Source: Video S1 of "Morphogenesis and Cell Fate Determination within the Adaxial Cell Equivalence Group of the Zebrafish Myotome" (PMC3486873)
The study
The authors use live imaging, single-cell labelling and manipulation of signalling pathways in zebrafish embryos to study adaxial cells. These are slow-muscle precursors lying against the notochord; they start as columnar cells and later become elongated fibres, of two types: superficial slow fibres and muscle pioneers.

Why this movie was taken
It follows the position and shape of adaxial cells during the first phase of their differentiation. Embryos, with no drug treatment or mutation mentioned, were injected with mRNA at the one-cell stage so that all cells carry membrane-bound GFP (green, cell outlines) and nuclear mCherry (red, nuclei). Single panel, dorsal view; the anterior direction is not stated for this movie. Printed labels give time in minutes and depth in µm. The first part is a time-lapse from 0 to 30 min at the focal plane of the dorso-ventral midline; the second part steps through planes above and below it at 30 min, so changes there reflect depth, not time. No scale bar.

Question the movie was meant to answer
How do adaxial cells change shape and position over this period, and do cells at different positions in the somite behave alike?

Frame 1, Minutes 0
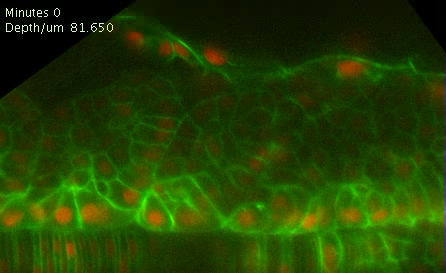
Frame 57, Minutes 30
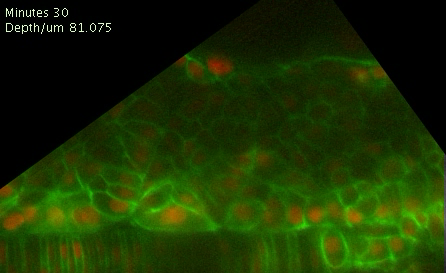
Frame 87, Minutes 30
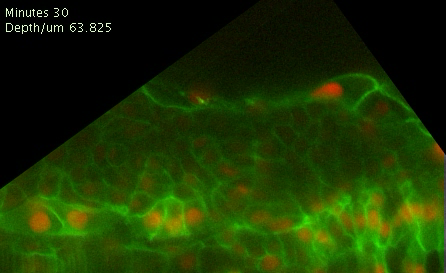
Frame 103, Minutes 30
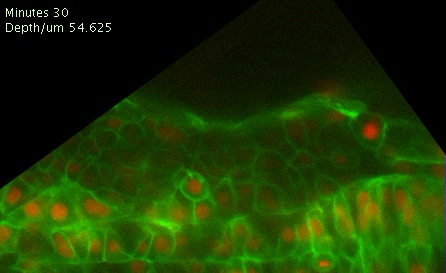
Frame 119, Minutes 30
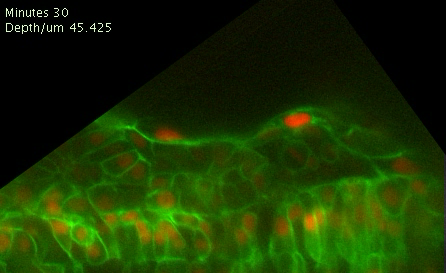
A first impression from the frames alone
A lateral somite cell sinks toward the notochord between neighbouring adaxial groups. Seen: the nucleus of the cell cupped by a bright membrane at this border moves medially by roughly half a nuclear diameter over 30 min, while the adaxial nuclei keep their distance from the notochord. Its cup comes to lie close to the notochord surface between the tapering tips of the two adaxial groups. The earlier notes did not describe this medial movement. Inference: border cells may wedge medially as adaxial cells taper, either pushing them into a lens shape or filling the space they vacate. Such a wedge could help shape elongation mechanically.

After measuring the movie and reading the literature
Somite border cells slide toward the notochord together
In this half-hour movie of one fish embryo, a cell at one somite border does move toward the notochord, together with three of the four other border cells that could be followed there, but nothing shows that it squeezes the neighbouring muscle precursors into shape.

What could not be tested comes first: no force or lineage data exist here, and before 30 min the movie shows a single plane. Whether this cell shapes its adaxial neighbours is therefore undecided.

Adaxial cells lie against the notochord and taper into lens-shaped groups, one per somite. The first reader saw a cell at the border between two somites sink into the notch between groups. That movement is real: its nucleus moves 9-10 px toward the notochord in 30 min by two tracking methods, about 0.6-0.7 of a 14-16 px nucleus. The notochord surface stays within 3 px and adaxial nuclei share no trend. The cup stops about 14 px short of the surface.

Depth is the main worry. The notochord stays in register, but early somite texture resembles planes 3-5 um deeper in the final stack. Nuclei of this border file shift medially by 2.1 px over 3.5 um and 3.5 px over 5 um (three nuclei each), so depth may account for about a third of the movement. It is unlikely to account for all: from 10 to 30 min the cell's surroundings match a stable depth while it moves ~7 px.

The cell has company. Of five nuclei linked through time in its border file, four move 9-10 px medially and one 1.2. At the next border two of three move more than 3 px, but depth alone could give that, so it is not independent support. Nor is the movement confined to borders: 6 of 11 other lateral nuclei also move more than 3 px medially, although none of four flanking nuclei do, and the left flank flows nearly as much as the file from 10 to 30 min. Lateral tissue meanwhile moves 11-17 px to the left as the notochord moves about 5 px the other way.

Figure 1 implies that left is anterior and that the cell is at the posterior edge of the somite in front. A review describes fast-fibre precursors moving medially and anteriorly in whole-somite rotation. The path fits; the cell's identity is inferred from position only.

The second notch gives no clear test of wedging, because dim cells seem to occupy it from the start. Passive filling and active wedging both remain open. Ablating the border cell, or tracking it in full volumes, would decide.

The paper leaves this cell unmarked, and Video S2 cannot show it. It is one early, modest example of a known kind of movement.

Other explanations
1. Depth artefact as main cause: ~0.12 for this cell. For: somite texture at 0-10 min matches planes 3-5 um deeper; nuclei of this file shift 2.1-3.5 px over 3.5-5 um; the cup wall at x=120 lies 3-4 px more laterally at 85-87 um, up to half its shift. Against: the nucleus stays in plane and moves 9-10 px; from 10 to 30 min its best-matching depth is stable (80.5-82.8 um) while it moves ~7 px. At 0 and 5 min this match is ambiguous. For the second border, depth is as likely as movement.

2. Broad medial narrowing of the whole lateral somite, the border not special: ~0.25. For: 6 of 11 other lateral nuclei, left flank. Against: right flank 0 of 3, mid-somite flow +0.1.

3. Active wedging that shapes the adaxial tips: ~0.12, compatible with the best explanation. For: cup and tips lie together. No evidence for force. My earlier counter-argument, that the second notch is already tapered with no border cell in it, is withdrawn: dim cells appear to occupy that notch from the first frame.

4. Passive filling of space left by tapering adaxial cells: ~0.3, compatible with the best explanation. Order of events not tested.

5. Drift or rotation: <0.05. Notochord and somite move oppositely along the axis.

Rivals 3 and 4 concern cause, so the figures do not sum to one.

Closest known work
Nearest, opened by passages: PMC6632013 (review). It says that in whole-somite rotation anterior border cells move laterally and posteriorly while fast-fibre precursors move medially and anteriorly, citing Hollway 2007 and Stellabotte 2007 (not opened; not returned by search). It also says the most posterior and medial cells elongate first, and a middle compartment (endotome) emigrates medially. Same: direction and approximate position. Left as new: only the measured 30-min path of one innermost border cell into the notch between adaxial groups, with its neighbours.

PMC8863375 (opened by passages): somites narrow medio-laterally as they mature; adaxial remodelling needs somite-notochord interaction (citing Yin and Solnica-Krezel 2007, not opened). No border-cell tracking in the passages read.

PMC2543113 (opened by passages): all-cell time-lapse of fast-muscle intercalation; later stage, side view.

PMC1904199 (opened by passages): mentions that border cells migrate or rearrange, citing Henry 2000.

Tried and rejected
Repeat at the second border as firm support: dropped, since nuclei there shift up to 4.2 px by depth alone over 5 um, more than their 3.4 px median movement. Claim that medial flow is confined to border files: dropped (left flank 10-30 min, 6 of 11 other nuclei). Argument that the second notch tapers without a border cell: withdrawn after closer view. Patch-based depth control underestimates depth shifts compared with nuclei. The centroid tracker for the next nucleus jumped onto the cup nucleus from 10 to 25 min; linked spots replace it. Local depth matches at 0 and 5 min landed on other cells and were not used. The first stack registration printed no numbers and was redone. Only 27 of 76 detected nuclei linked across all seven times.

